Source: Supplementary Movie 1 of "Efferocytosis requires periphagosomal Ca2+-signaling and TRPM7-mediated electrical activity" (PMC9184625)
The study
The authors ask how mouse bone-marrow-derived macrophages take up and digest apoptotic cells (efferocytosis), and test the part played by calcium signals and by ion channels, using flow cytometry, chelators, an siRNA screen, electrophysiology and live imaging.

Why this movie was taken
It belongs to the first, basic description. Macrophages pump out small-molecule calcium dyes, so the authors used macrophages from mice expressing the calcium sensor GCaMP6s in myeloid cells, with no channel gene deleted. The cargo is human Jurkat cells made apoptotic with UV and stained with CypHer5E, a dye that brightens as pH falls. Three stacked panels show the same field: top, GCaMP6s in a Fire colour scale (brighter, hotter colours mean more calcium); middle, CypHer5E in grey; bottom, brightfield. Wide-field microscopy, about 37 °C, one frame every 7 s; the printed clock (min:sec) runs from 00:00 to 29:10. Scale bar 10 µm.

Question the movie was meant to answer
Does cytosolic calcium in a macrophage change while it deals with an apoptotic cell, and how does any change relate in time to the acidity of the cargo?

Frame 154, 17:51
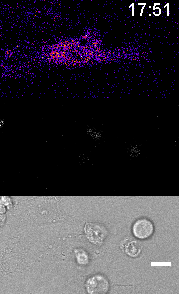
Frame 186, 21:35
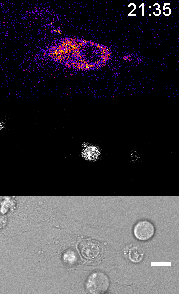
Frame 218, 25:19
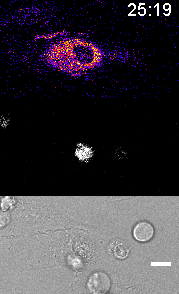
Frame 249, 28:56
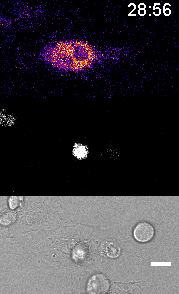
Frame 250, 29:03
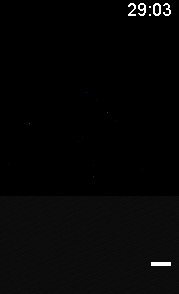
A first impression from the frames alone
Calcium changes mode after uptake: spikes, a pause, two isolated transients, then a minutes-long elevation. Seen: about two dozen brief GCaMP6s peaks occur up to 17:23. Spiking pauses from about 17:51 to 19:29 while the corpse is drawn in. Single transients follow at 19:36 and 21:28. After that there are no surges of seconds, only a slow climb to a peak near 27:25-27:32. Known: calcium systems can move from oscillations to a sustained plateau when the balance of entry, release and clearance changes. Inference: closing or maturing the phagosome may switch the source or clearance of calcium, rather than simply adding calcium. Cell rounding and time-dependent drift are alternatives.

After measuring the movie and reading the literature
Calcium spikes give way to slow rise
In the one macrophage filmed eating a dying cell, calcium flashes about every 45 seconds largely stop as the corpse is drawn in, and calcium signal then climbs slowly for minutes, a pattern the authors already describe and plot.

Limits first: this is one eating macrophage, no other live movie exists, and the tests that could show a switch of calcium source (no-cargo cells, ratiometric sensor, calcium removal) cannot be run.

A macrophage must catch a dying cell and then digest it. The first reader saw calcium change from spikes to a slow elevation between these stages. The broad pattern is there. The cell fires 24 times up to 17:23, every 43.5 s on average and never more than 70 s apart; then it is quiet for 133 s as the corpse enters its outline. Afterwards there are 4 events where about 15 were expected, and added test spikes are recovered, so they are not merely hidden. The details are less tidy than reported: 22:17 matches 21:28, both are weak, and the largest late event is the hump at 27:32.

The slow rise is partly shape. Brightness per area rises about 3.5-fold while the cell rounds up. The whole-cell sum, corrected for display clipping, peaks at 1.8-2.2 times the pause but 1.5-1.8 times the troughs just before it, and is only 1.24-1.32 times them at 22-25 min. It later falls while the outline still shrinks. I infer a real but modest rise, clearest after 25 min. Acidity climbs mainly from 19 to 22.5 min.

A neighbouring macrophage touched the same corpse until about 14:14 and then nearly stopped spiking: 17 peaks before, 1 after. So spike loss need not require swallowing this corpse. But the neighbour retracts, its left-edge signal roughly doubles, and an acidic body brightens there; it cannot serve as a clean control, nor show that the slow rise is special to the eater. The two cells' spikes are no more synchronous than chance, which does not exclude a slow common fade.

The source paper already reports the finding: oscillations about every 49 s, then a sustained rise correlated with acidification, with this cell plotted in Fig. 1f, gap included. In its population data the lasting elevation is next to the phagosome; general cytosolic calcium goes up and down from 10 to 60 min (Supp. Fig. 6), so this cell's steady climb may not be typical. Fly macrophages also flash calcium on corpse uptake. What is left is a weak lead from one neighbour. Cause and mechanism are untested.

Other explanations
1. Closure switches source or clearance (reader): timing fits; 1 of 1 neighbour loses spikes without taking in this corpse, although another acidic body at its left edge brightens from about 18 min and may be its own cargo. 0.25 as single cause. 
2. Rounding/thickness only: footprint shrinks from x 8-151 at 8:10 to x 44-99 at 27:32; non-ratiometric, clipped display. Against: corrected sum 1.5-1.8x at the peak; later fall while still shrinking. The sum is model-dependent and only 1.24-1.32x at 22-25 min, so it could explain most of the early plateau. 0.25 for the whole plateau. 
3. Field-wide drift or fading corpse-derived signals: 2 of 2 visible macrophages lose spikes within about 3 min, with single flashes at 19:36 and 19:57. Against: their earlier spikes are not synchronous (10 of 17 within one frame, chance 7.8, p 0.21), so no shared moment-to-moment driver is seen; a slow common fade remains possible. 0.3 for spike loss. 
4. Spikes hidden by plateau: rejected by insertion. 
5. Focus, bleaching, splice: rejected for frames 1-249 by steady sharpness and a rising signal.

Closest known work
PMC9184625 (opened; source paper, the nearest): same cell, same switch, same plot; left over are only the named pause, the shape correction and the neighbour. PMC4912690 (opened; Drosophila macrophages): a calcium flash with each of 68 engulfments, none with beads; differs in having single flashes and, in passages read, no train followed by a plateau. PMC8534458 (opened): apoptotic cells cause phagocyte calcium entry by Mertk-PLCgamma1-IP3R and Orai1-STIM1; no single-cell mode change in passages read. PMC4824159 (opened): only reference entries returned, citing Kruskal and Maxfield 1987 (oscillation in frustrated phagocytosis) and Myers and Swanson 2002 (Fcgamma spikes). The 1987 paper (PMC2114725) could not be opened; the 2002 one was not found. PMC10399989: abstract only, not opened.

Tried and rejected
Masked spikes (insertion test); focus loss; rounding as whole cause (disfavoured, not excluded). Withdrawn from my first version: that the neighbour shows no slow rise, and that its baseline is steady as proof against drift; the whole-strip mean was steady (0.143 to 0.159) only because loss on the right and gain at the left edge offset each other. Synchrony of the two cells' spikes: not above chance (0, 1 or 2 frames: p 0.84, 0.21, 0.66). Negative-event control uninformative. Outlines before about 11 min unreliable and unused. Closure time not measurable.

